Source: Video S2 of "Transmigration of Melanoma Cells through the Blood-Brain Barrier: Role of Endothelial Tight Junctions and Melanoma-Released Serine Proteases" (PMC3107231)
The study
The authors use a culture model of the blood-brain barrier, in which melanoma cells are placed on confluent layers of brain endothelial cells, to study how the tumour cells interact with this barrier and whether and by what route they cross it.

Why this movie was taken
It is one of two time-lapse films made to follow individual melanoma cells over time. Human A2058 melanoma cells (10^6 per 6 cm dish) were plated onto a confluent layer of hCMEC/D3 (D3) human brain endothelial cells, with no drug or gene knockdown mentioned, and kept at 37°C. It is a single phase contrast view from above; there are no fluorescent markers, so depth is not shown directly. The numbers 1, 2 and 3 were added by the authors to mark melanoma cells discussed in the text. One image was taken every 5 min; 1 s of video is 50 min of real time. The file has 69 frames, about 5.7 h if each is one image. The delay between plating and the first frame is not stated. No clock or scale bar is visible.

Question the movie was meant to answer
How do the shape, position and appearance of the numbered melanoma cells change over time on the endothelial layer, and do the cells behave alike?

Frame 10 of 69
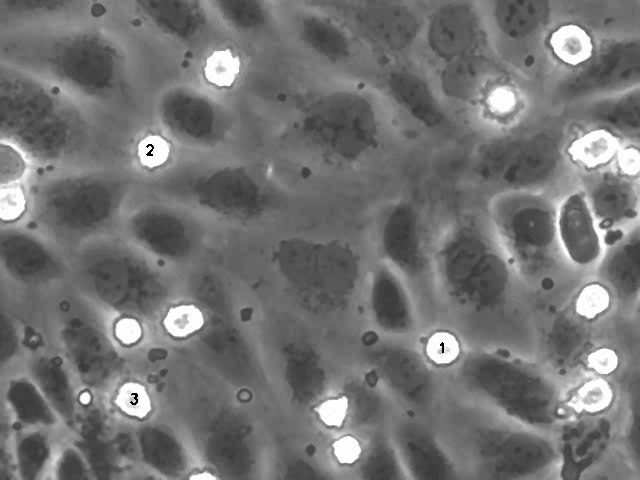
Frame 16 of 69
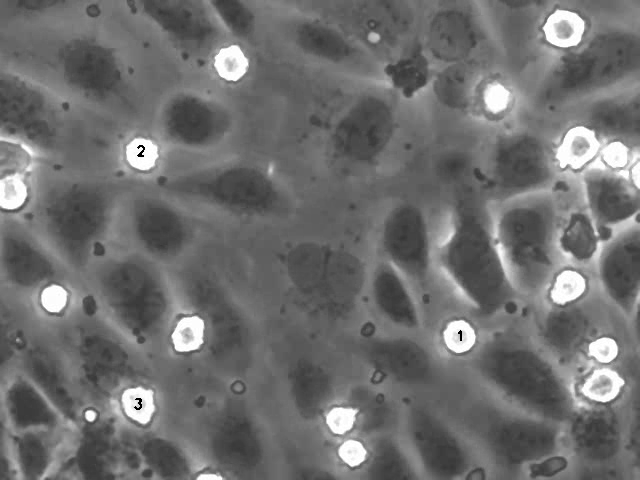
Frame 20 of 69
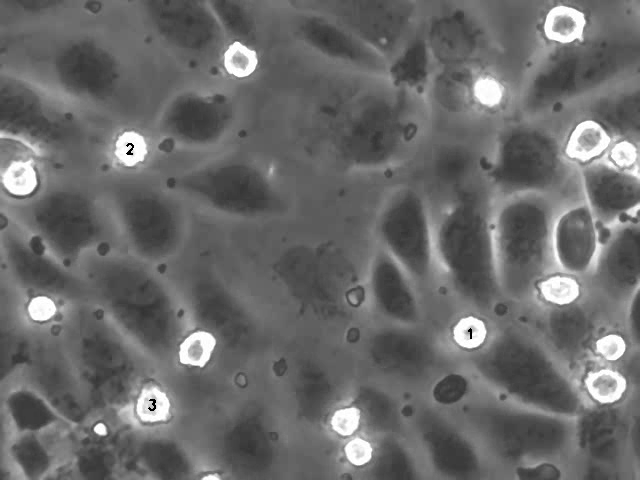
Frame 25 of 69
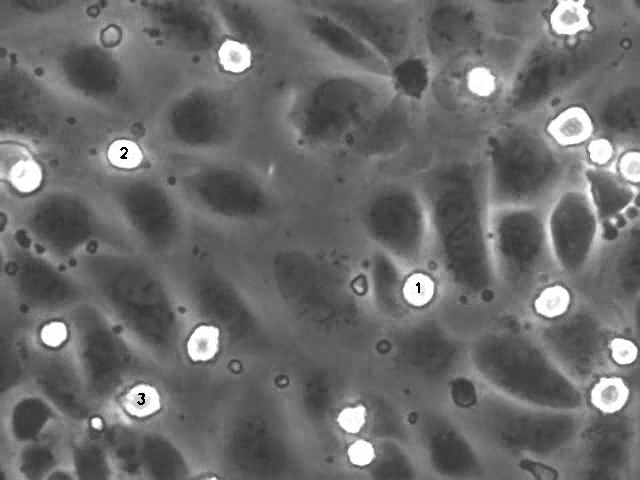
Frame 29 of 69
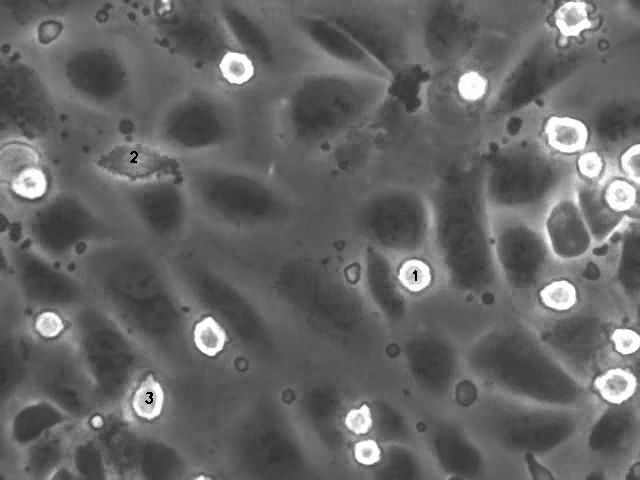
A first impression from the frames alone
A dark cell crumples like a dying cell, then re-inflates within about 10 minutes and re-spreads. Seen: a smooth rod (10) turns into a pale rimmed oval (12) and a shrunken body with bright inclusions (14). It is crumpled by 16, a larger smooth oval by 18, and a pointed spread cell by 24-25. It later shortens and lengthens again. Established: final apoptotic collapse would not normally end in re-spreading, although recovery from early apoptosis (anastasis) and reversible contraction are both known. Inference: reversible actomyosin contraction or volume loss and recovery is likely. If the cell is endothelial, this could briefly weaken the barrier.

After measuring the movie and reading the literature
A shrivelled cell refills and spreads again
One unlabelled cell, in a layer of brain vessel-lining cells with tumour cells on top, shrank to half its outline and puckered, then smoothed out within about ten minutes and spread again; the film cannot show whether it was a vessel-lining cell or a tumour cell, or what caused it.

What could not be tested comes first. There is no label for cell type, no death or calcium reporter, no inhibitor, no leak measure and no melanoma-free film. The report therefore concerns the shape change of one cell, not its cause or its effect on the barrier.

The shape change is real. In the row of dark cells right of cell 1, one smooth elongated cell shortens over frames 10-15, turns pale with a dark rim, looks ragged at frames 14 and 16, is smooth by 17-18 and large and pointed by 24-25. Its outline falls from 2415 px at frame 6 to 1177 at frame 15 and reaches 2454 at frame 25; 44% is regained in the two frames after 16. Four segmentation settings agree, consecutive outlines overlap strongly, and no jump or repeated frame explains it. It shortens again by frame 29, more mildly. Against a strong reading: the crumpling is mainly visual, since solidity falls only to 0.92; brightness does not follow area smoothly; and no neighbour could be tracked as a control.

Reversible contraction fits best, because the change is mainly along one axis, affects one cell and ends without division. Myosin as the force is inference. Recovery from apoptosis is less likely: one nearby cell that blebbed into a dark cluster never regained a smooth spread form, whereas this cell did not fragment. Without a caspase marker it is not excluded.

Identity is open. The cell was in the row at frame 1, which suits endothelium. But it recovers through a pale rimmed oval and a lens, as do two melanoma cells while flattening: Video S1 cell 1, which briefly reverts at frames 18-19, and an unnumbered cell here at frames 47-57. The barrier-weakening idea is thus unsupported.

Of five candidate bodies looked at closely, one shows the full tracked event, one a similar but untracked change, and three none. Video S1 has no full repeat. A rhythm is not supported.

The paper describes only numbered melanoma cells in the videos; Figures 2, 4 and 6 show fixed RBEC. The nearest paper I opened shows spontaneous minute-scale Rho-driven retractions in endothelial cells; re-rounding of intercalated melanoma is also known. What remains new is a single whole-cell example. Two-colour labelling and a melanoma-free control would identify it.

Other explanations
Passive squeezing by neighbours or the adjacent bright cell as main cause: about 10%. For: the row crowds and turns later. Against: pale space surrounds the cell as it shrinks in frames 11-16. Osmotic or volume change: about 10%. For: area and brightness change together in part. Against: one cell only, mainly one axis; volume not measured. Anastasis: about 5%. For: shrinkage and ragged outline; Fig. 4 reports apoptosis of co-cultured RBEC at 24 h. Against: no fragmentation or lasting blebs, fast recovery, a second shortening; no caspase marker, so not excluded. Overlap with or replacement by another cell: about 4%. For: a large change between frames 16 and 17. Against: IoU 0.79 at that step and nothing seen arriving or leaving. Mitotic rounding or failed division: about 3%. Against: no division, irregular outline, second shortening. Focus or compression artefact: about 3%. Against: neighbours stay sharp. Compression blocks are visible and limit fine surface detail.

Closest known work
Nearest opened: PMC11378911 (passages): sparse HUVEC show spontaneous Rho-driven protrusion-retraction cycles lasting minutes. Same: reversible endothelial contraction. Differs: local edge events, no tumour cells, no halving of a whole cell in a confluent layer. What is left as new: only this one whole-cell collapse and recovery in a melanoma-brain endothelium co-culture.
PMC4266671 (opened, passages): uveal melanoma cells intercalate, flatten, later round up and go under the endothelium. Same if this cell is melanoma; differs: no rapid re-inflation in the passages read. PMC6497229 (opened, passages): spontaneous endothelial gaps without extravasating cells; not single-cell collapse. PMC6170572 (opened, passages): anastasis after a death stimulus is removed; resembles the look. PMC6433661 (opened by keyword only): electron microscopy of cancer cells and cerebral endothelium; the keywords found no such event. PMC6893293 (abstract in a check, not opened): calcium bursts contract single Drosophila cells by about 50% of area, reversibly; induced, faster, embryo. PMC3933692 (abstract in a check, not opened): endothelial myosin around transcellular invasion pores.

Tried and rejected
Rhythm: autocorrelation peak 0.38 at lag 18 disagrees with the 13-14 frame trough spacing, and a further shallow trough at 34 breaks it; rejected. Neighbour area control: track jumped between boundaries; unusable, so there is no quantitative control cell. Area of the second event: segmentation failed in several frames from 57 on, and it is not proven that the ragged body at 54 and the oval at 56 are one cell; appearance only. Dark body near cell 1 (frames 12-50): becomes a small ring; a floating fragment. Blebbing cell (frames 9-69): no recovery to a smooth spread form; its death is judged by look only. S1 lower-left cell: slow shape change, no collapse. Effect of melanoma distance and frequency of events: not tested, too few events.

